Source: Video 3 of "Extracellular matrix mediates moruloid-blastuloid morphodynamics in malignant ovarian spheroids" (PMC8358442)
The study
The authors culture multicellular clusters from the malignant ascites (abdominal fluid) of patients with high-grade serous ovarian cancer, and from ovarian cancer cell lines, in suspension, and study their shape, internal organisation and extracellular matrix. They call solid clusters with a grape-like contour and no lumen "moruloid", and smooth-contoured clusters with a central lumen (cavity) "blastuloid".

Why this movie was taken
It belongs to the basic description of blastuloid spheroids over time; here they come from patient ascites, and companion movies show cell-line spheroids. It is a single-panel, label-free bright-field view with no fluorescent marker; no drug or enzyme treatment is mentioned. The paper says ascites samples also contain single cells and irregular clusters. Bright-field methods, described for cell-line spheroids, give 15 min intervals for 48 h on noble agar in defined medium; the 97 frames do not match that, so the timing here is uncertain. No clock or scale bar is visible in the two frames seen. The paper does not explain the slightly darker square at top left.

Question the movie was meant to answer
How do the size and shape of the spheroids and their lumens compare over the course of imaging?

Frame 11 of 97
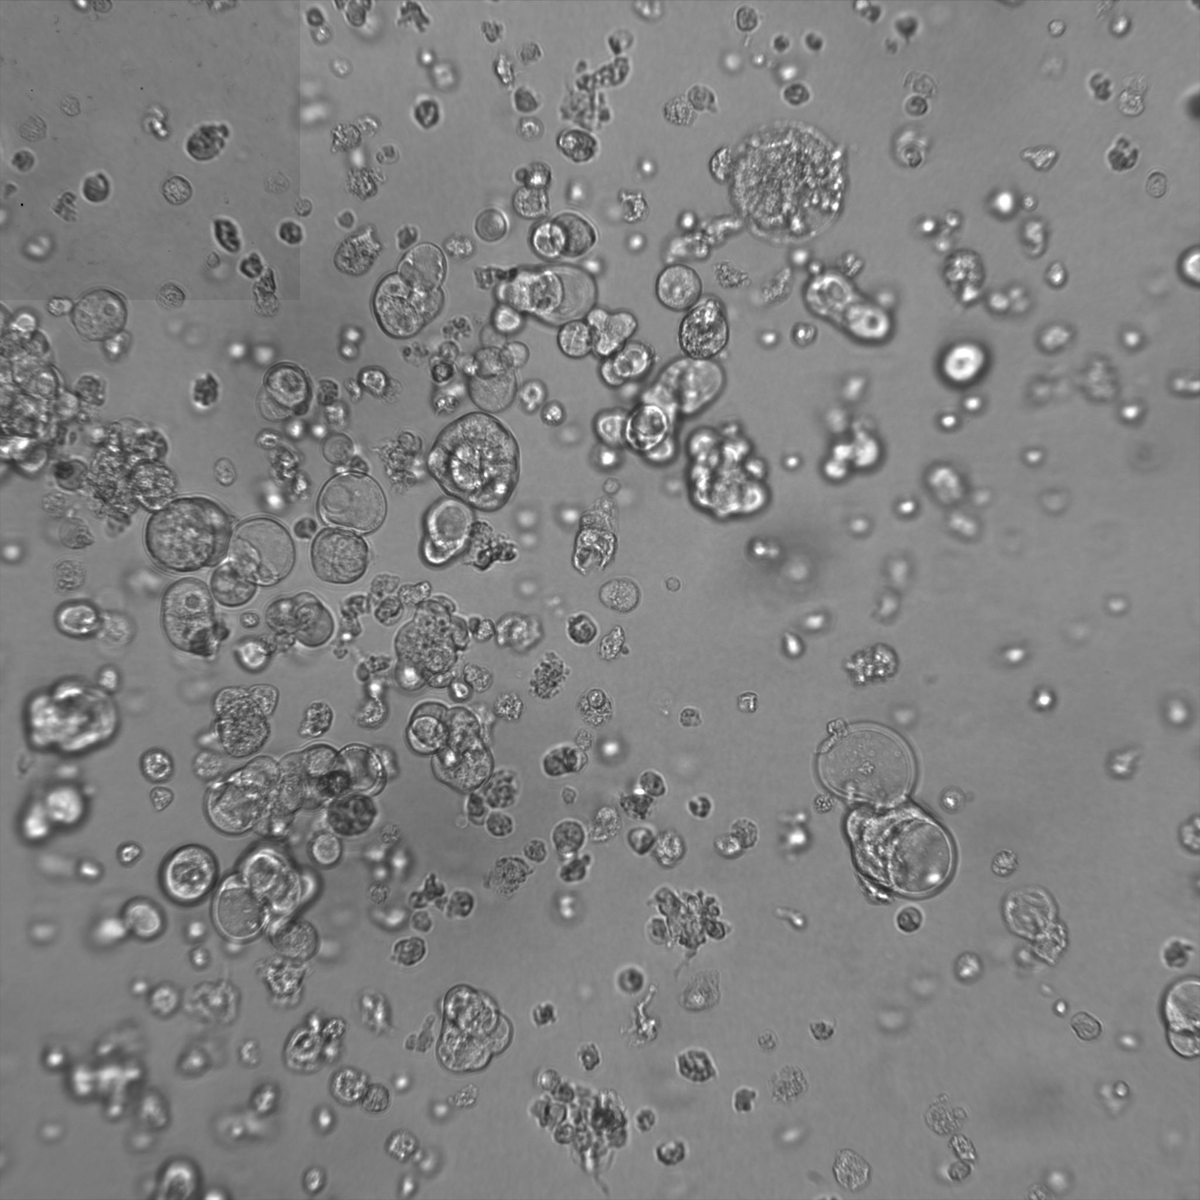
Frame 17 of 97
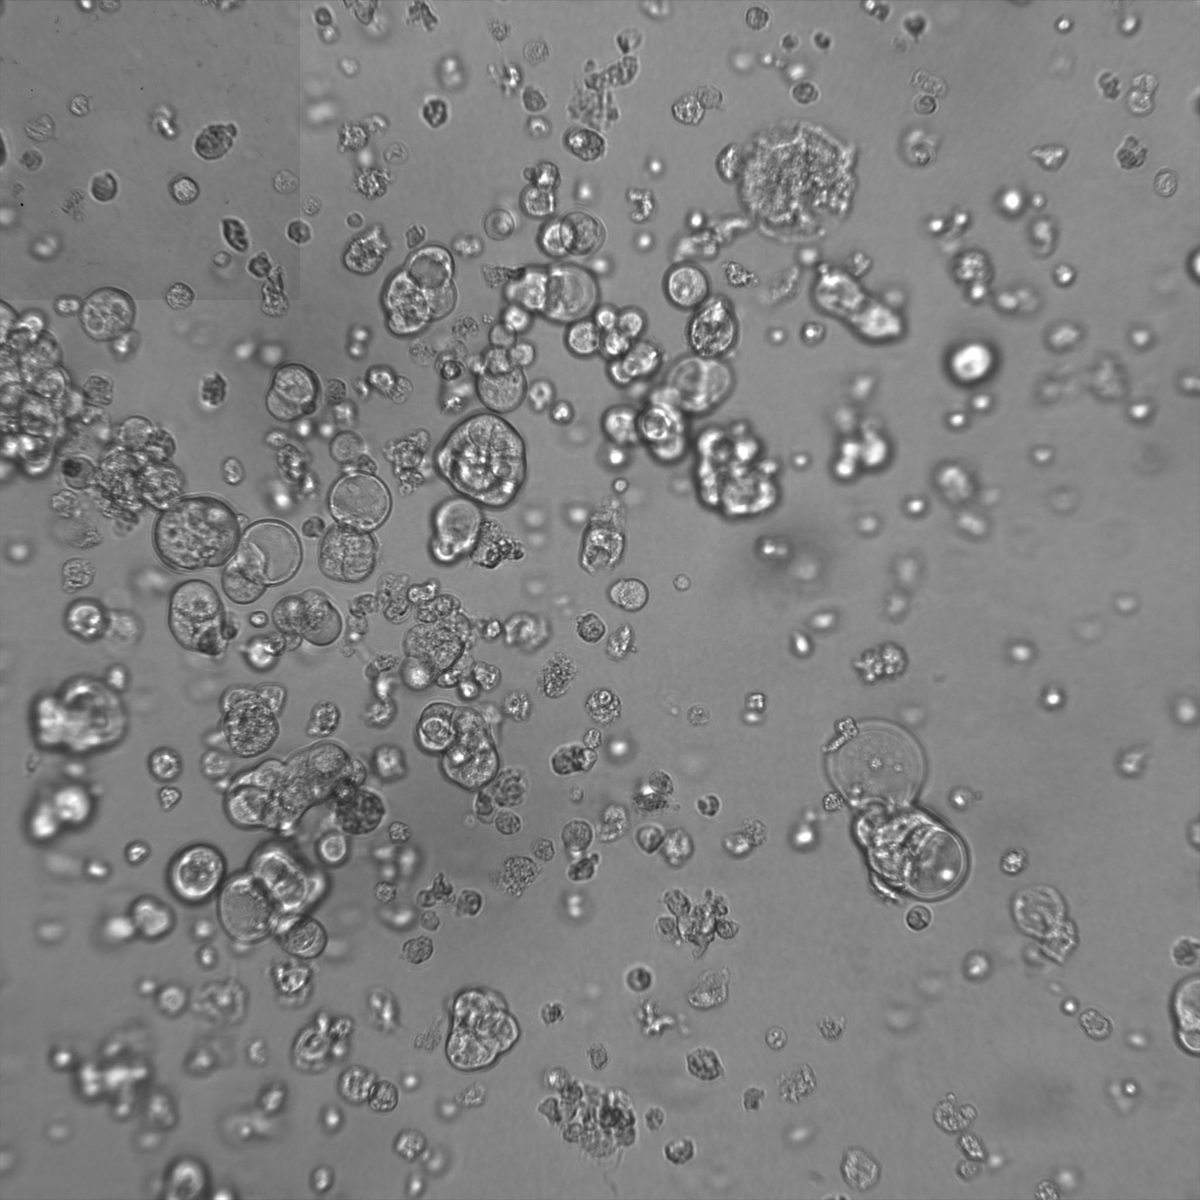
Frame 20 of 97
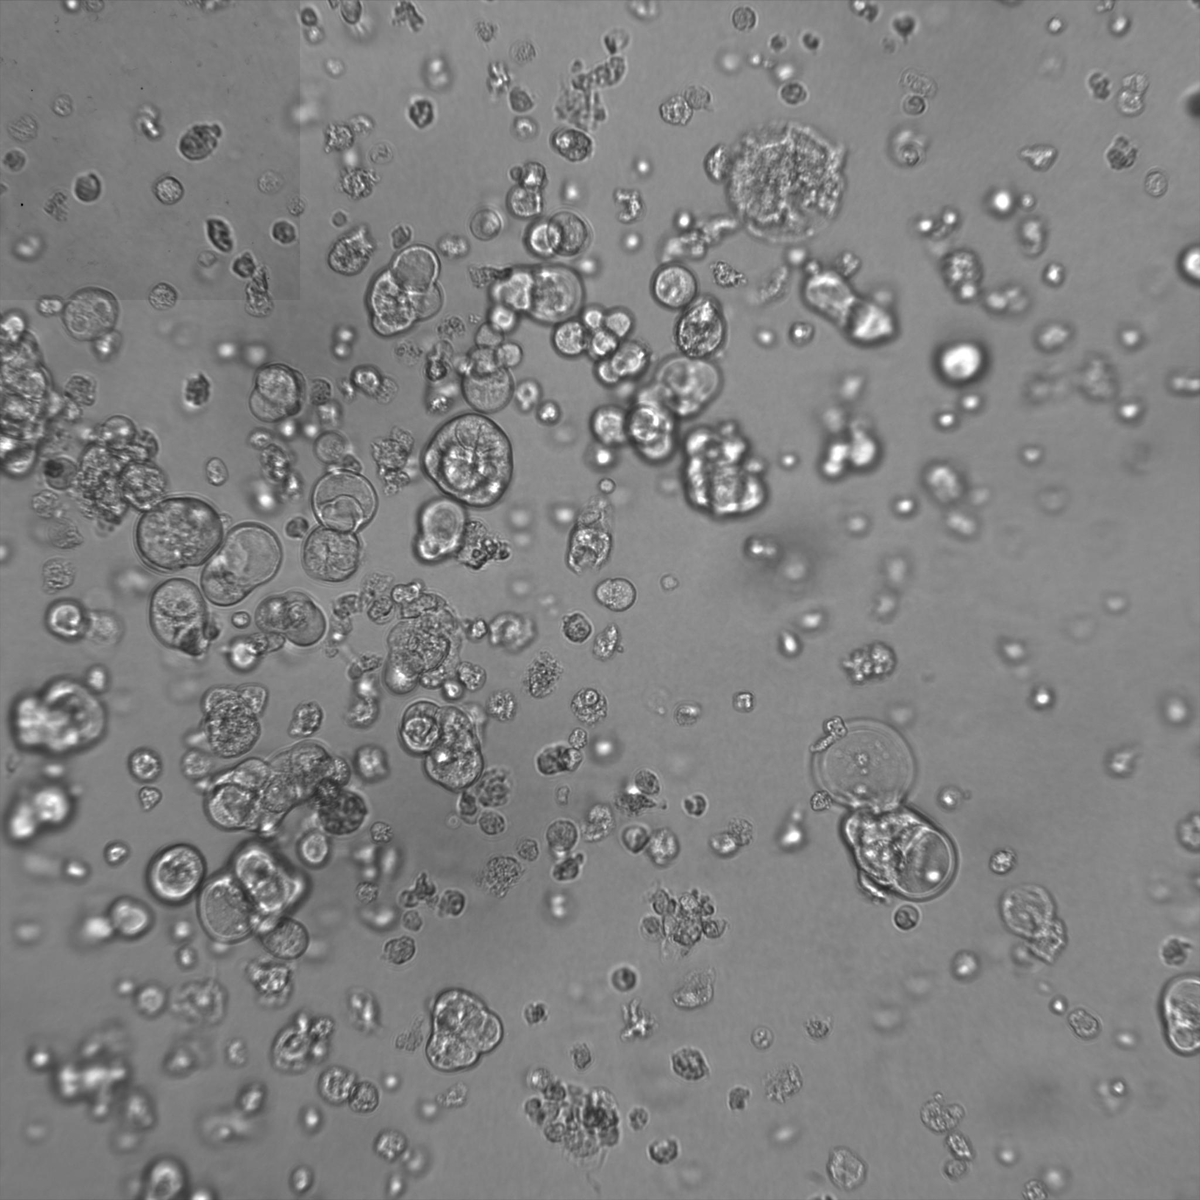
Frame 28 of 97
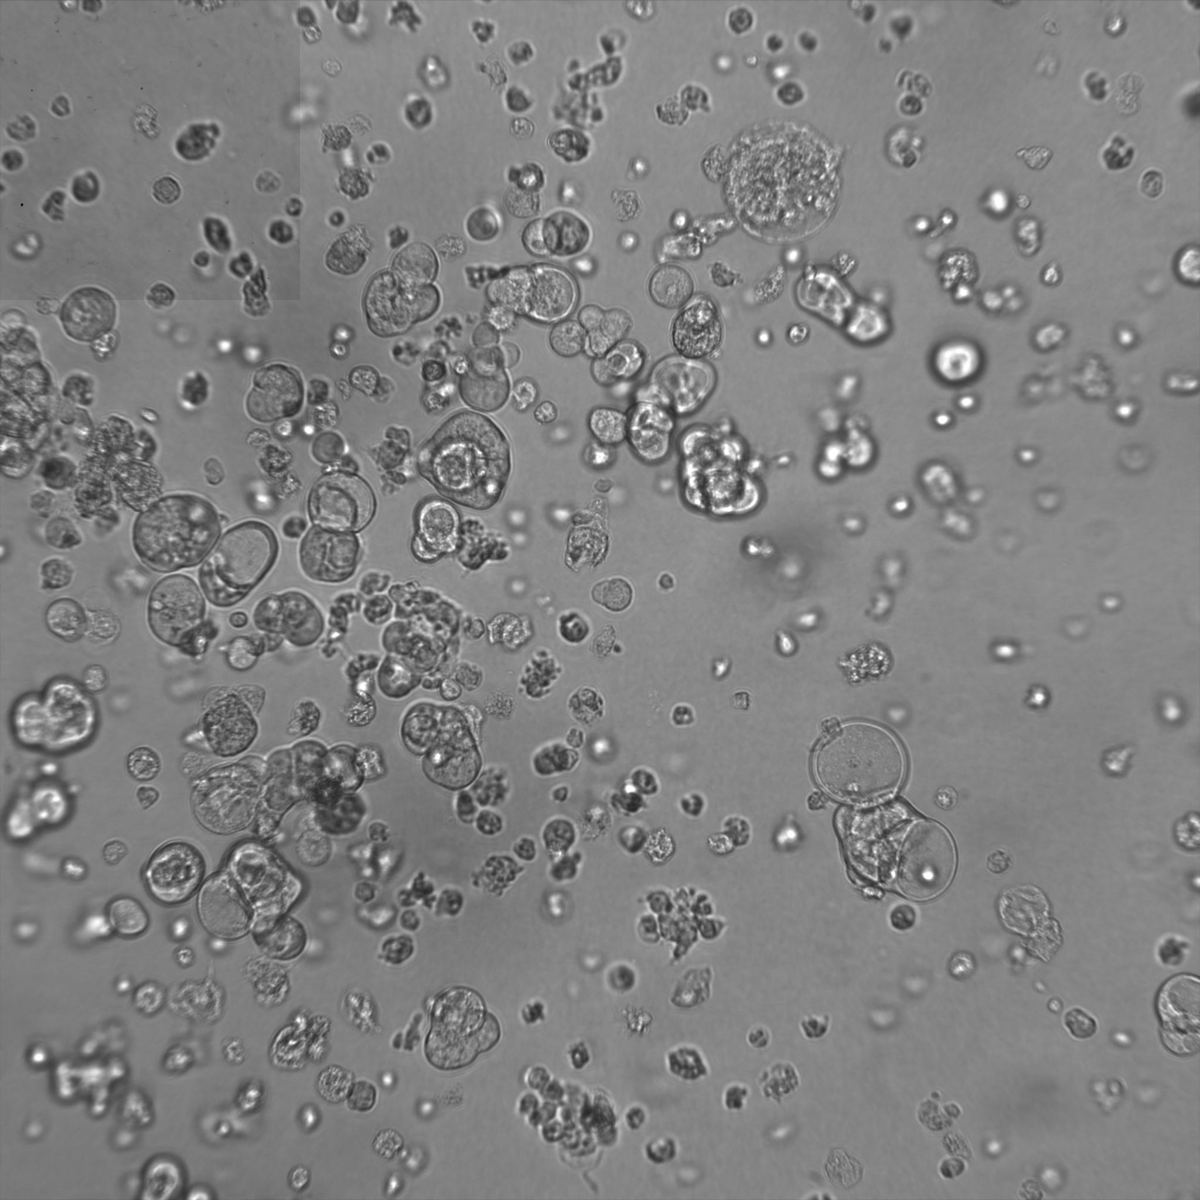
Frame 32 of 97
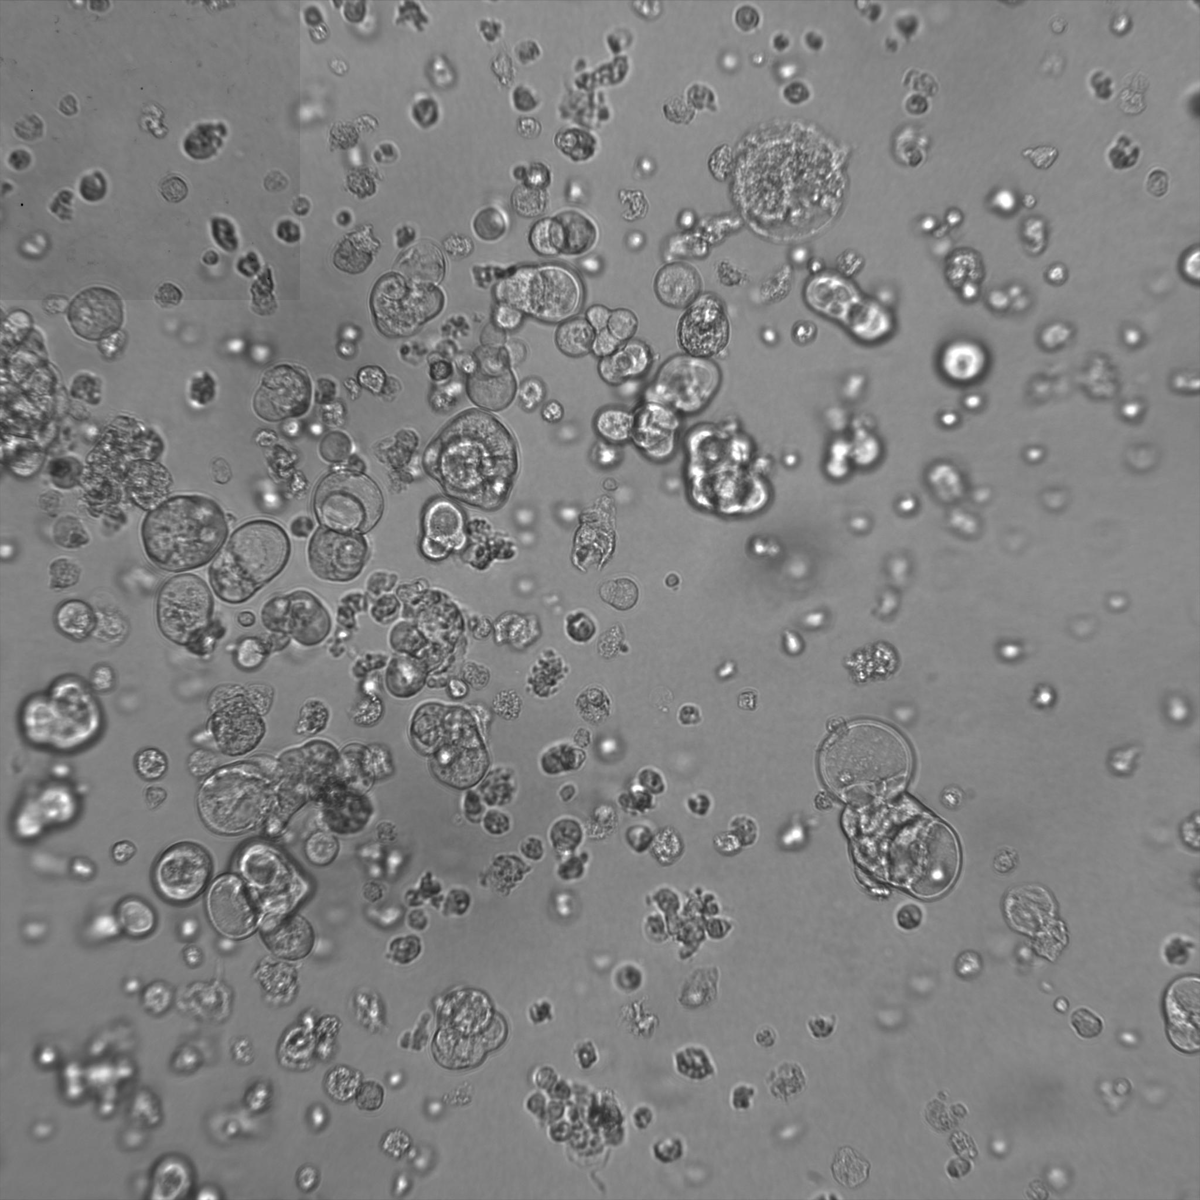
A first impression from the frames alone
Sawtooth volume cycle, with irregular intervals and one collapse before full refilling. Seen: the body contracts around frames 11-18, widens slowly, pulls in sharply at 39-40, 67-68 and 73-74, and recovers each time. It ends with a clear, smooth bulge on the side facing its neighbours. The last two abrupt collapses are only about six frames apart, and the later one comes before the body is back at full reach. Known: OVCAR3 blastuloids collapse reversibly and lose labelled luminal fluid (PMC12590526). Inference: a barrier that simply fails at a fixed stretch should collapse at about the same size each time. An early second collapse suggests a weak spot that has not resealed, or contraction rather than pressure as the trigger. The final bulge may mark that weak spot.

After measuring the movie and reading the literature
Patient tumour cyst collapses again before fully refilling
A small hollow-looking cell cluster from an ovarian cancer patient's abdominal fluid swells slowly and shrinks abruptly four times, and one of these four collapses comes six frames after a partial one, when only about half or less of the lost area has returned.

What cannot be shown comes first. Bright-field images cannot tell leakage from contraction, and no dye, z-stack or inhibitor is available. The one indirect test of the first reader's cause, a weak spot that has not resealed, went against it.

The movement itself is real. A body in a patient ascites sample swells slowly and shrinks abruptly at 11->12, 39->40, 67->68 and 73->74. The first two intervals are equal at 28 frames; only the last, 6, is irregular. Outlined area falls by 49%, 31% and 34% in the last three. At 40 and 74 focus and stage are steady, nearby objects hold still, and the right-hand neighbour moves towards the body. The collapse at 68 overlaps focus drift but persists after the reset.

One of three later collapses is early. At 73 the area is 81-86% of that at 67, and 39-54% of the lost area has returned, depending on the tracing. Repeat tracing separates frames 66 and 73, but expanded frames carry about 10% error because the edge facing the neighbours is ambiguous. The free edge was almost back at full reach. Possible small dips at 58 and 64 remain unresolved.

An isolated G1M2 spheroid in a companion movie gives 13 collapses; 2 of 12 later ones begin at 88-90% of the previous size. Together, 3 of 15 in two bodies argue against one sharp failure size. Size still matters: starting sizes in that spheroid vary by only 9%. Its early repeats followed collapses of median depth and stopped far above its floor, and depth did not predict the next wait. Incomplete resealing, and emptying in two steps, are therefore not replicated; the two-step form rests on one event. Two lumens emptying separately would also fit.

The final bulge is visible, but it grows where a separate dome sat, long after the last collapse, so calling it the weak spot is unsupported.

The source paper reports lumen fluctuation and shows large-small-large ascites stills without traces; its patient fields and matrix figure add no spontaneous cycle. The nearest paper traces sharp collapse, recovery and dye loss in OVCAR3, and organoids and Hydra show the same kind of cycle. What remains is a small addition: one traced ascites cluster and occasional collapses before full refilling. Per-frame volume with luminal dye would be the next test.

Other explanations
1. Wall contraction triggers emptying. For: collapsed body rounds up and a neighbour is drawn in; PMC12590526 lists contractile stress among candidates. Against: nothing specific, and recoil after a leak looks the same. About 20%.
2. Two lumens or lobes emptying separately at 68 and 74. For: notched two-lobed outline at 71-86; the area missing at 73 is on the neighbour side. Against: both lobes shrink together at 74. About 25% for this pair.
3. Tilt, overlap or focus at constant volume. For: no z-stack; drift at 68; ambiguous right edge in expanded frames. Against: several edges retract together in steady focus at 40 and 74, and an isolated V5 spheroid does the same. About 5%.
4. One fixed failure size plus measurement scatter. For: hand sizes at 39 and 67 differ by 4%; V5 pre-collapse CV is 9% over 13 events; expanded-frame tracing SD is about 10%. Against: 73 lies outside the range at 66; V5 has starts at 88% and 90% of the previous one. About 15%.
5. Final bulge is the weak spot. Against: it appears about 15-20 frames after the last collapse, no expelled material is seen, and it may be an inflating neighbour. About 10%.
Rivals overlap; figures are not meant to sum to one.

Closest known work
Nearest: PMC12590526 (opened by passages). OVCAR3 blastuloids show sharp partial-to-complete collapse and progressive recovery, called periodic, with diameter traces, loss of luminal fluorescein, junction changes and arrest at acidic pH. Left as new: an ascites cluster traced through several collapses, and starts below the previous size; the passages read do not describe either.
PMC7903752 (opened by passages): pancreas and cholangiocarcinoma organoids inflate and suddenly collapse; model ruptures at a limiting cell-to-cell distance. Same kind of cycle, other tissue, assumed fixed limit.
PMC8664257 (opened by passages): Hydra spheroids rupture at a critical stretch, with variable cycle numbers and a later change in oscillation behaviour.
PMC8358442: source paper. PMC12238380, PMC6773445 and PMC11949850: search hits only. Blastocyst searches gave nothing closer. Papers were not read in full, so absence in print is not proven.

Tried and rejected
Circle fits failed on the elongated body. Automatic left-edge values at 31 and 37-40 jump to interior lines and are not used for depth. First V5/V4 segmentation merged neighbours: V5 repeated, V4 not, so V4 serves only for the presence of large falls. V5 'left' spheroid is cut by its crop and merges a neighbour, so its counts are not used. In the V5 count, falls 30->31 and 32->33 were merged into one event, giving 13 events; the 92% cut-off was chosen after seeing the data. A check gave no output. Depth-versus-wait test not significant; prior-depth check against incomplete resealing. Repeat tracing is ambiguous in most expanded frames. Other bodies in the main movie were viewed, not measured. My earlier statement that V5 supports two-step emptying was too wide and is withdrawn.

